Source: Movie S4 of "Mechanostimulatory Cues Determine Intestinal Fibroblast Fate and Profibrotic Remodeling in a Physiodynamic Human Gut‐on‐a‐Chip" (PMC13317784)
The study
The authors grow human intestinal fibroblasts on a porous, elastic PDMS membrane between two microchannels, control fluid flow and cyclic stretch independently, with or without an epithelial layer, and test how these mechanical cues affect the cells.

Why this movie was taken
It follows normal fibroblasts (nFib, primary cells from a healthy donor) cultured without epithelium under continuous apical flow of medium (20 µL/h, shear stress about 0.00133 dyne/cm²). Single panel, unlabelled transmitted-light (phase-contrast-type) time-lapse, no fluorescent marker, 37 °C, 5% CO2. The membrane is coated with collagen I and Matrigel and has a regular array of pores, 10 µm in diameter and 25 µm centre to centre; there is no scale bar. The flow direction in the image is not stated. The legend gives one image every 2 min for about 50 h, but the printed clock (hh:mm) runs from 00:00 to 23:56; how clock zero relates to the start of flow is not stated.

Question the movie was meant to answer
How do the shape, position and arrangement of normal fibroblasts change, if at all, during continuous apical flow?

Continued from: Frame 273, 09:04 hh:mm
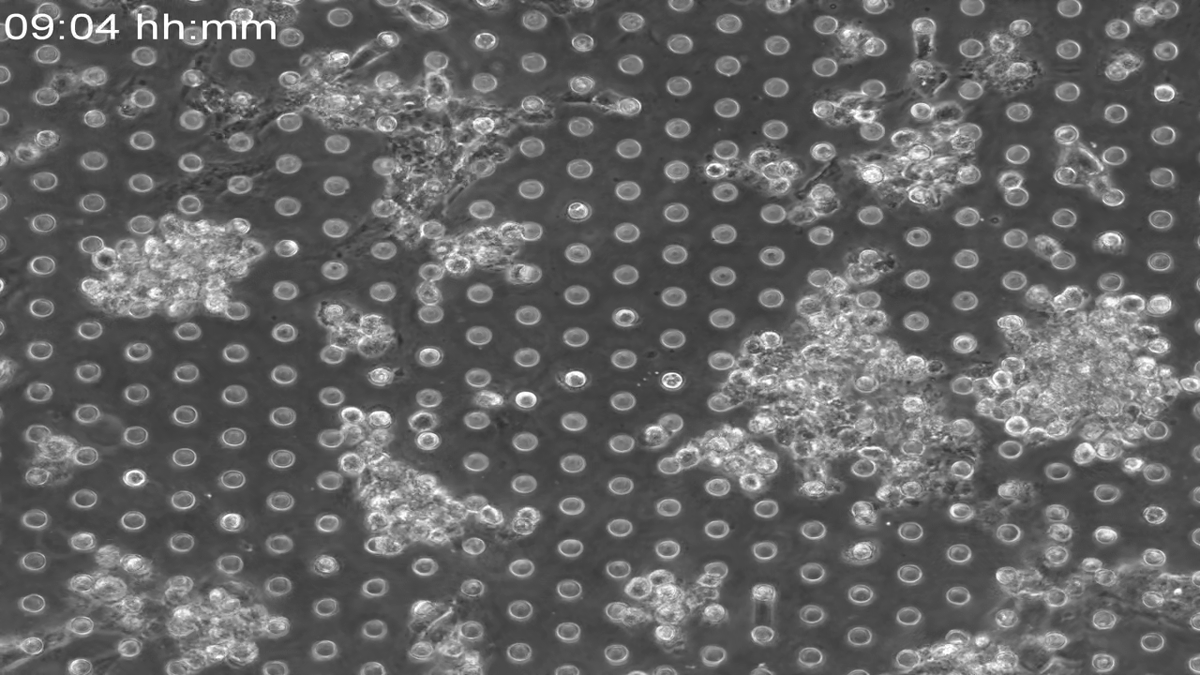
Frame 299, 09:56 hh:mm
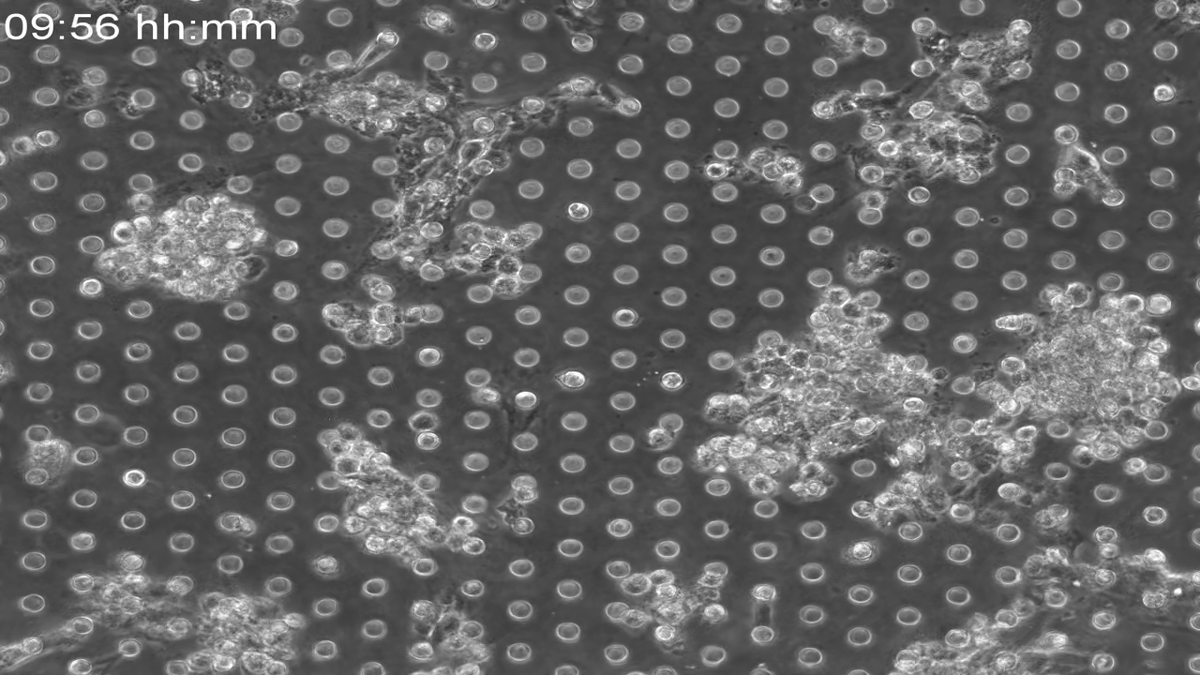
The fibroblasts keep gathering into larger groups, while some rounded cells regain grip on the membrane. The small group that reached the central island at 09:04 is drawn into its margin by about 09:28. On the opposite side, the lower flank spreads as a looser sheet toward the right-hand island, nearly or actually bridging the gap. The island's upper tip meanwhile withdraws from the cell pair it had approached, so that contact did not last.

A rounded cell at a pore below the small upper-left cluster moves up to meet it by 09:36, leaves the pore and is absorbed by 09:56. Another rounded cell, farther down, flattens in place, confirming that it is alive and can still adhere. The large left island holds its lower corner until about 09:36, loses it by 09:48 and rounds up. The upper-right cluster reconnects with its neighbours, so the 09:04 compaction was reversible. Local contact and tension still explain these differing directions best; flow's role is unresolved.

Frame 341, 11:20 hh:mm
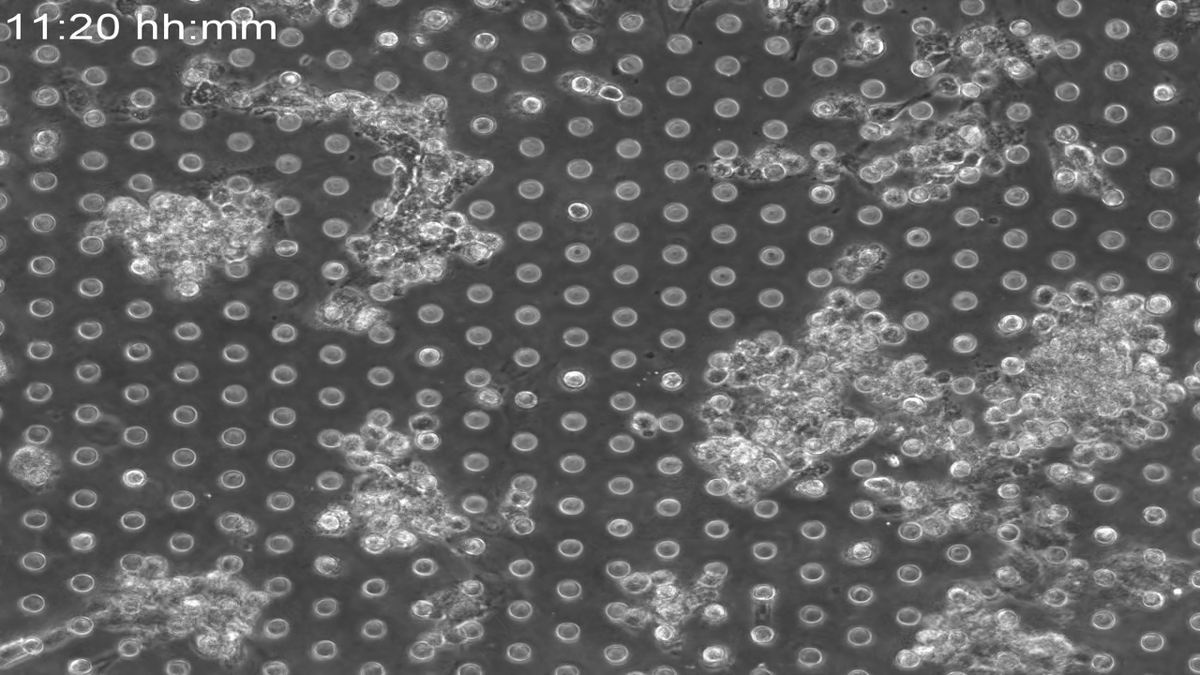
The fibroblasts remain caught between tension and adhesion, and the left-centre island shows both in turn. It narrows at its upper part by 10:08 and is pulled nearly apart by 10:24, with a chain of rounded cells above a compacted mass. From about 10:52 elongated cells bridge the gap, and the parts are rejoined by 11:20. Surviving contacts probably let the cells rebuild a link quickly. On its flank, one bright cell with a rough outline by 11:04 may be blebbing; contractility or early death are both possible.

In the upper-left group, a taut strand forms along the top by 10:40. The outer arm detaches between 10:52 and 11:04, leaving two rounded cells near its former end, while the remaining group narrows into a bent band. The small cluster below compacts toward it.

The central island's lower margin tightens while the neighbouring sheet stays loose, so the 09:56 merging was only partial. No shared alignment emerges, and flow's role remains unresolved.

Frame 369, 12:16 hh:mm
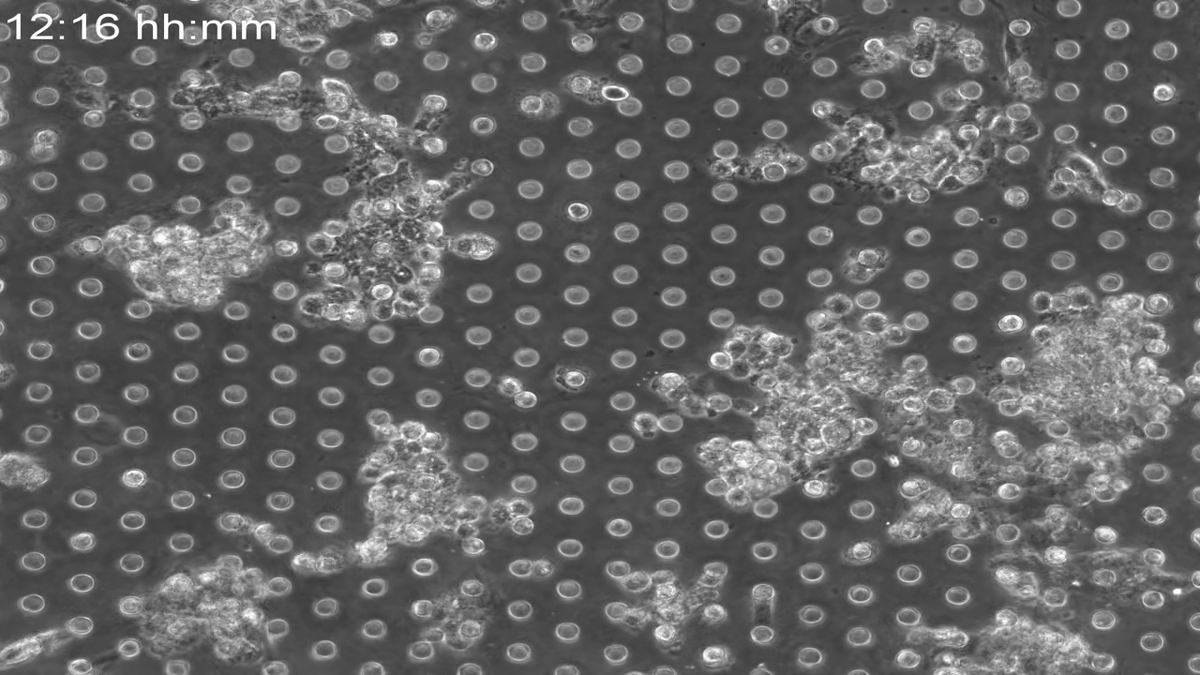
The fibroblasts are consolidating some islands while breaking others, again with tension and cell contacts apparently setting the outcome. The left-centre island, rejoined at 11:20, compacts into one mass by about 11:48, so the rebuilt link could carry load. This leaves the rough-edged cell isolated at its old site until 12:00. By 12:08 that cell has shifted toward the island's lower corner, and by 12:16 it lies in a short chain there. It may have crawled or been pulled, so the move does not settle whether it is healthy or dying.

The upper-left band absorbs the small cluster below it by about 12:00; its lower part broadens, with rounded cells around a darker, granular middle. The lower-left island loses its long outer arm between 11:36 and 12:00 and rounds up, leaving a spindle behind. The upper-right cluster pulls into a crescent, separate from cells above, while a nearby cell elongates. The central island's flank opens into lobes. Movements still share no direction, and flow's role is untested.

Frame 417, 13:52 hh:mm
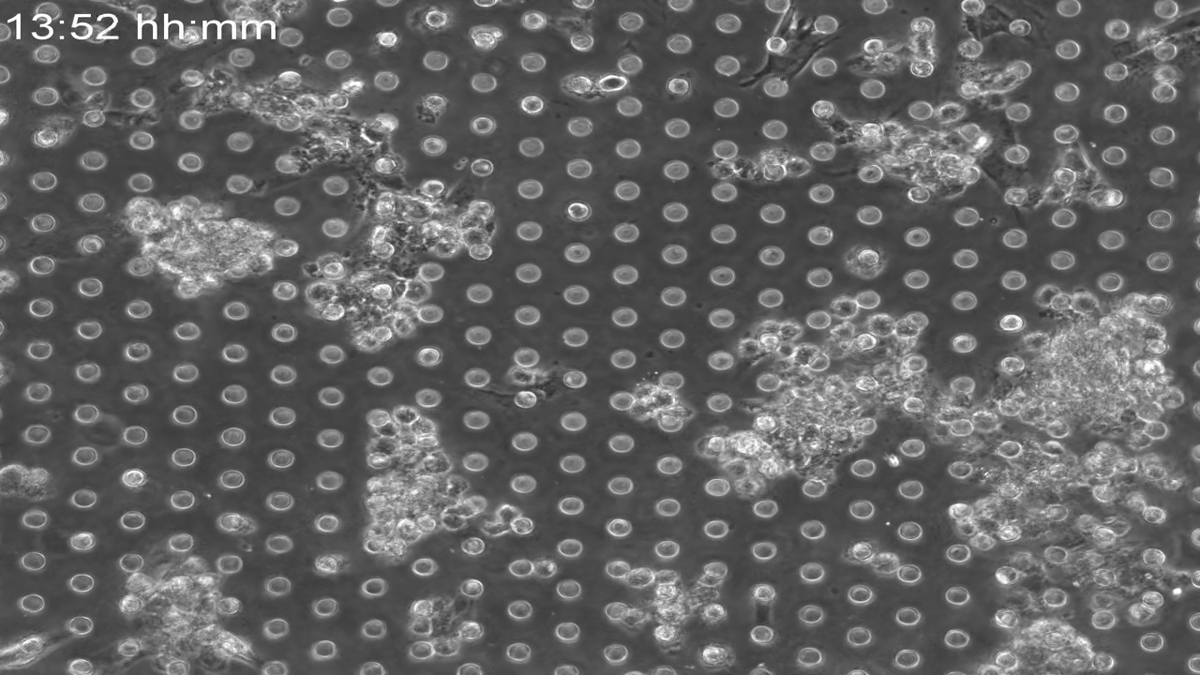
The fibroblasts are still trading contacts, but some isolated cells are now spreading properly. The pair between the left-centre and central islands becomes a flat cell or small group with thin processes by 13:52, and dark, streaked, elongated cells, already detectable along the upper edge by 12:28, are clearer and longer from about 13:20. Adhesion and cytoskeletal organisation therefore remain available, perhaps more readily where cluster tension is absent.

The large left island drops its outer point, swings toward the upper-left band by 12:48, then returns by 13:04 without fusing, and shortens again at 13:52. Such reversal suggests alternating pull on opposite anchors; steady drag explains it poorly. The upper-left band thins at its neck by 13:20, then its lower mass divides into lobes. The central island loses its flank satellites, which are a separate compact cluster by 13:36, while the adjoining sheet gathers toward the right-hand island, leaving only a narrow link.

The chain noted at 12:16 breaks by 12:32, so that attachment was brief. Flow's role remains unresolved.

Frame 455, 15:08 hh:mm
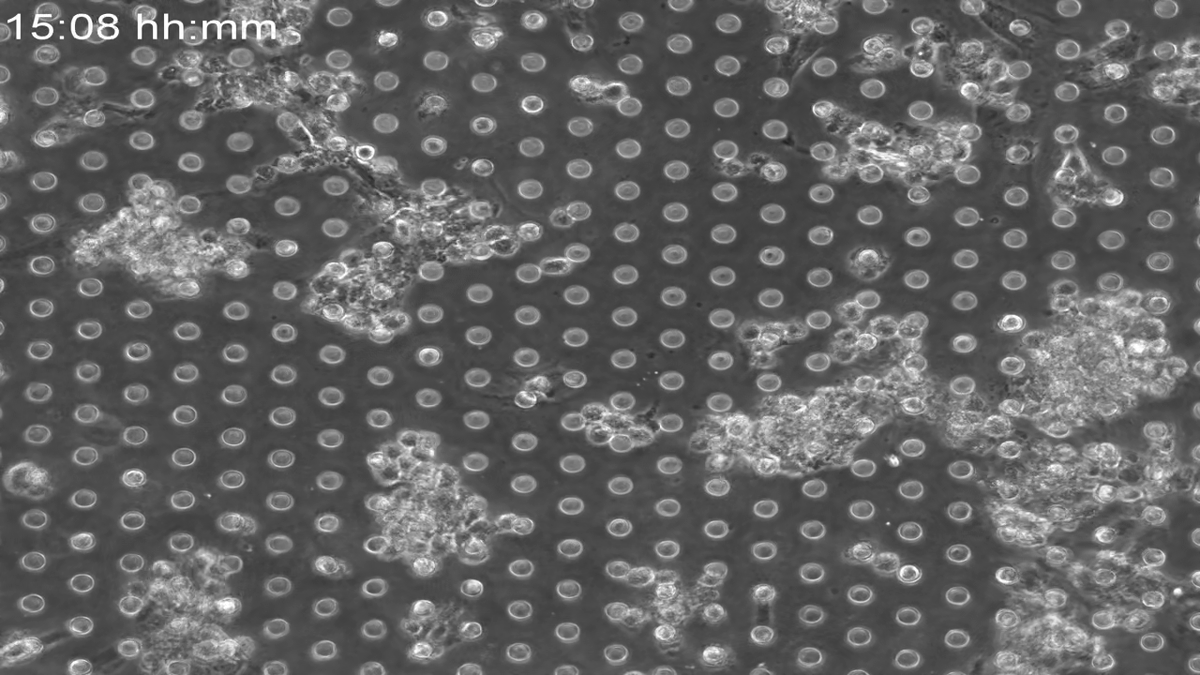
The fibroblasts are still swapping anchors, and much of the spreading I stressed at 13:52 did not last. The flat cell or pair between the left-centre and central islands has lost most of its thin processes and rounded up by 15:08, so isolation from a cluster does not secure adhesion.

The large left island moves about one pore spacing away from the upper-left band, mostly by 14:32, then holds and bulges along its upper edge. The band's lower mass tightens by 14:16, but a dark, taut strand joins it to the upper part from about 14:32 and persists, while a new arm extends toward a spindle-shaped cell by 14:56. The neck was therefore rebuilt, probably by elongated cells bearing tension.

The left-centre island draws its upper cells into a narrow chain by 14:56, which recoils by 15:08. The central island compacts obliquely, leaving looser cells along its upper flank. These differing directions again favour local contractility, without excluding a flow effect.

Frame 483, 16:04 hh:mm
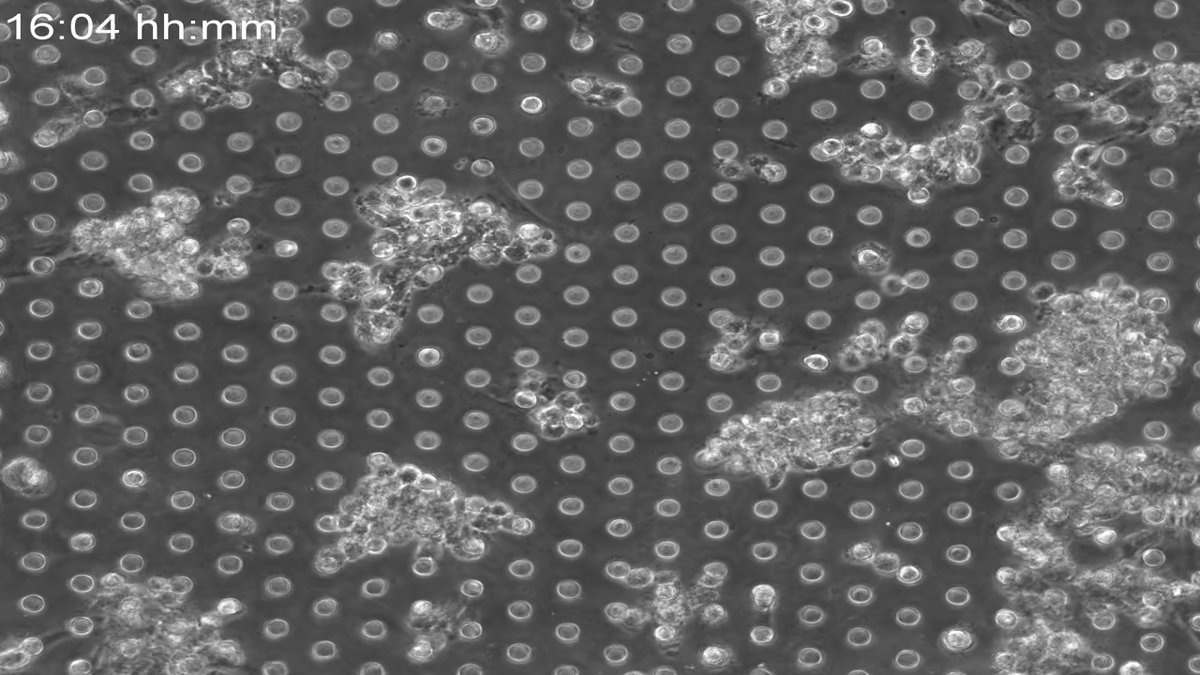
The fibroblasts are breaking overstretched links and gathering the freed cells into new groups. In the upper-left band, the rebuilt dark strand parts by 15:20, so it was only a temporary bridge. The lower mass draws back from the upper part, reshapes into two limbs, and by 16:04 has taken in the spindle-shaped cell its arm had approached.

The small cluster beside the central island crosses to the neighbouring rounded pair by 15:36. A long, thin process holds out on its far side through 15:52, then is lost by 16:04 as the group bunches up. That process points away from the merger, so adhesion was probably resisting contractile tension until it failed.

The left-centre island keeps its side anchor while its upper cells sink into a broadening base. The central island sheds its upper-flank cells and becomes a smooth oval, consistent with cohesion and contraction. The upper-right cluster loses its streaked texture, rounds up and links to cells above. Movements remain differently directed; flow's role is unresolved.

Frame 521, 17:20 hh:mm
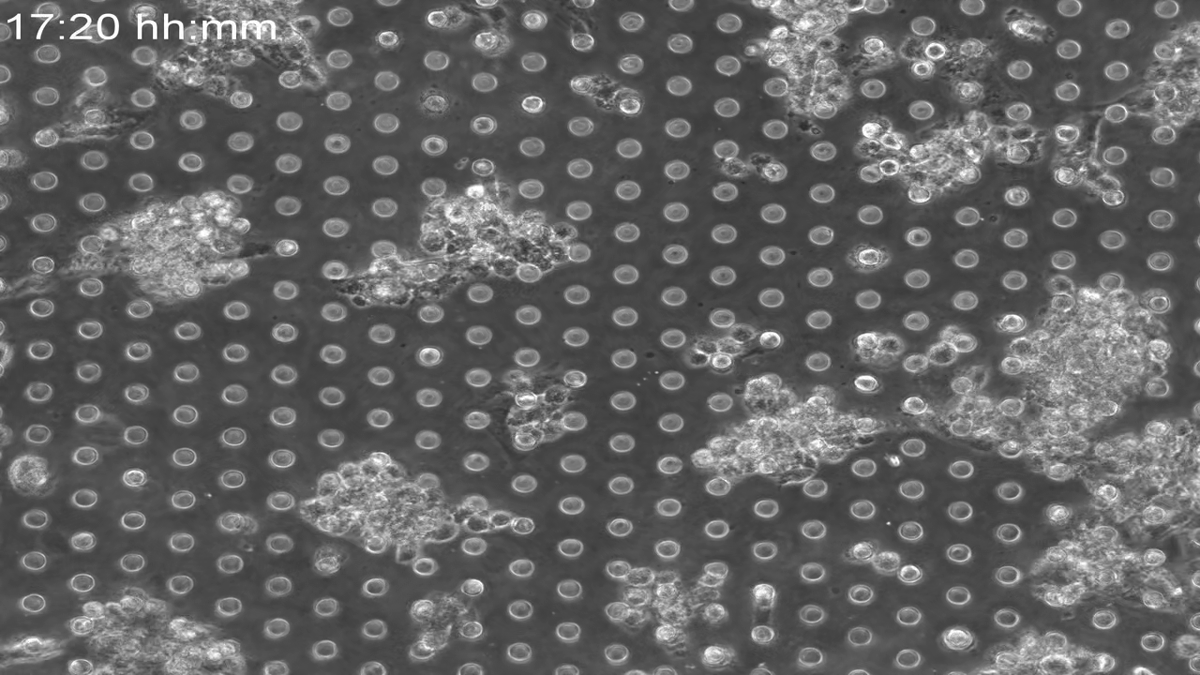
The fibroblasts are rebuilding tension-bearing links while still shedding weaker anchors. In the upper-left band, a taut strand runs between the upper mass and lower limb from 16:16. The upper mass loses its outer corner and compacts away, while the lower limb, held at its tip by a dark process until about 16:56, flattens along the strand by 17:20. Elongated cells probably carry the load and guide or drag the rounded ones.

The large left island holds a short process to a single cell at a pore from 16:16 onward and has a long tail on its opposite side by 16:40. Anchored both ways, it broadens with little net travel.

The left-centre island loses its lower corner between 16:56 and 17:08 and compacts, leaving a round cell behind. The central island's smooth oval was transient: it bulges upward and regains a thin bridge to the right-hand island. The lower-right group pulls in its margin and opens gaps. Both stability and collapse follow local anchors; flow's role remains unresolved.

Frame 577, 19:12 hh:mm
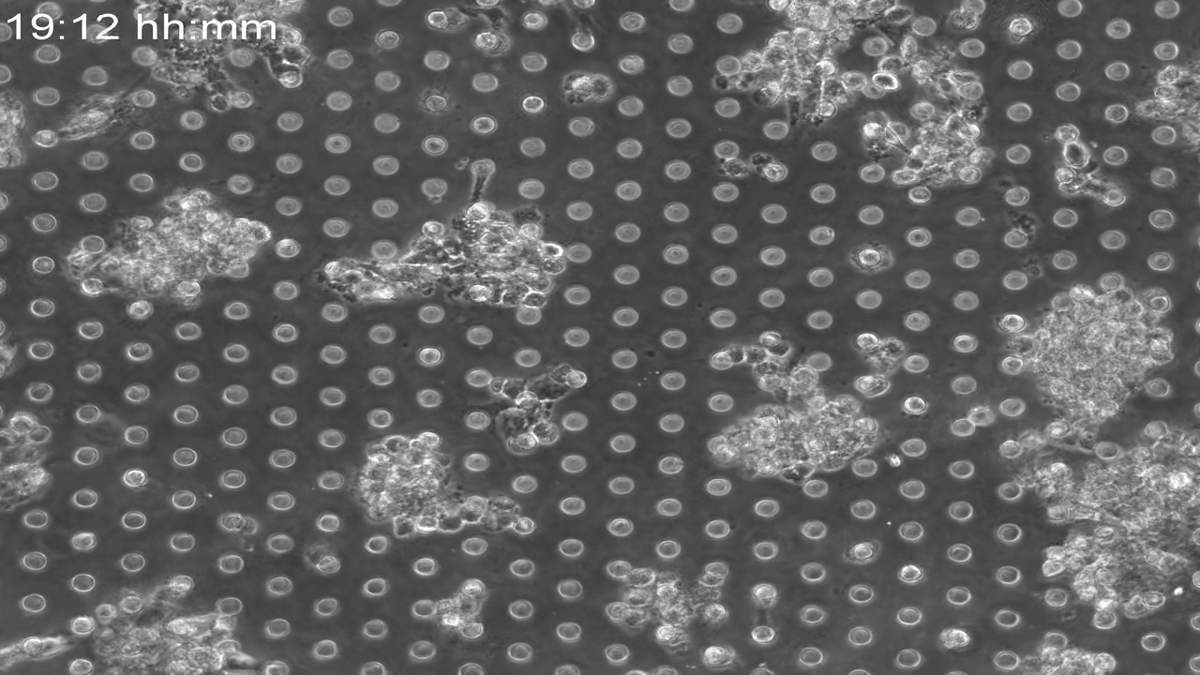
The fibroblasts are again trading stretched anchors for compact islands, and the 17:20 bridge between the central and right-hand islands was only temporary. It is nearly or fully parted by 18:16; the right-hand island then pulls in its pointed arm by 18:32, rounds up, and keeps only a narrow neck to the bunching lower group. The central island meanwhile takes in the small group above it, so tension redirects cells toward surviving contacts.

The upper-right cluster joins the group above it by about 18:24, and a dark, straight process stretches from its other side, faint at 18:08, until it spans two to three pore spacings to a granular cell at a pore beside the right-hand island. It holds through 18:56, then fails by 19:12, leaving granular remnants near that pore. Fibroblasts can therefore still bridge two clusters, although neither body is drawn across.

The left-centre island withdraws its far side from about 18:16 to 18:56 while its opposite chain holds a pore, probably contracting toward the firmer anchor. The large left island loses its short process by 18:00 and its tail between 18:56 and 19:12.

The upper-left band's lower limb shortens by 17:36 but re-extends, with a straight, probably load-bearing strand from 18:16 and a new thin process reaching a pore. No shared alignment appears; flow's role remains unresolved.

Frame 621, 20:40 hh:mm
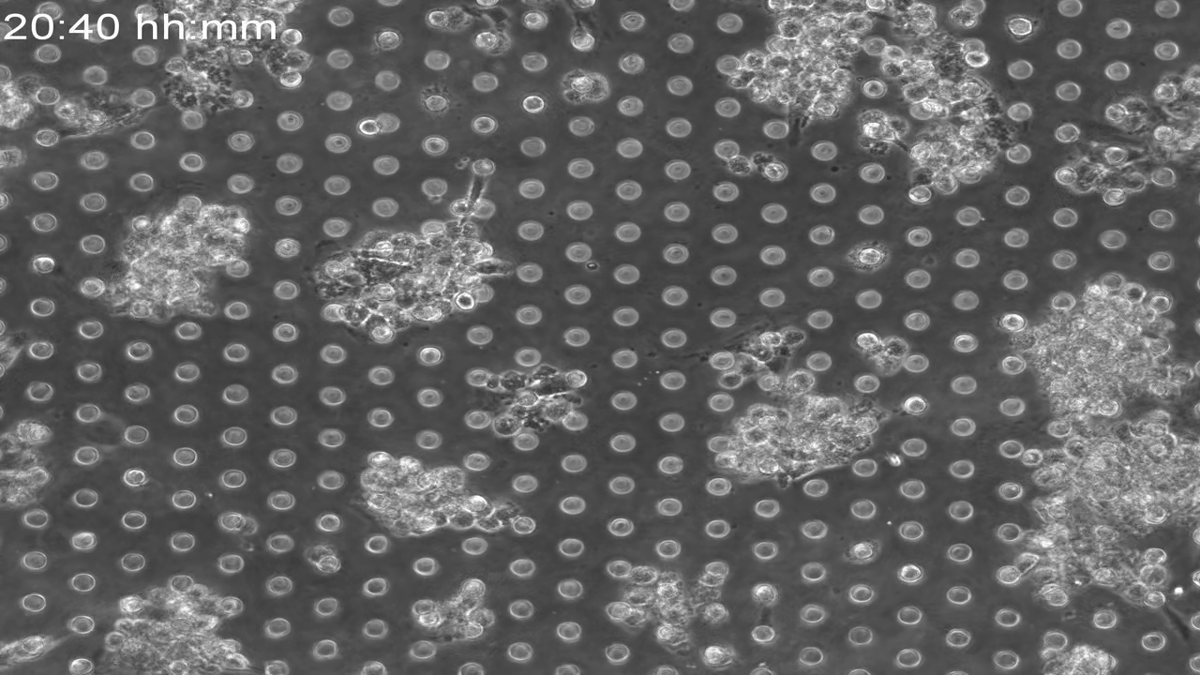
The fibroblast islands keep contracting toward whichever side still grips, while a few cells put out new processes. The upper-left band shows this best: its tip holds near one pore as the opposite flank draws in by more than one pore spacing, mostly by 20:08. The band becomes a compact oval, but its straight strand and the thin process reaching a pore survive, so neither was as temporary as earlier bridges. The left-centre island likewise bunches toward its pore-held chain, supporting the firmer-anchor idea from 19:12. The large left island, with no comparable anchor visible, pulls in one side by 19:56 and the other by 20:24.

Adhesion is still being renewed. Above the central island, the small group sends out a fine process by about 20:08, which persists. Below the upper-right cluster, a process grows again from 19:28 along the path of the one lost by 19:12 and is clear at 19:44, but it is shortened to remnants by 20:00 and gone by 20:40, so the second attempt also failed. The right-hand island's narrow neck broadens, reversing its near-separation. No common alignment emerges; flow's role remains unresolved.

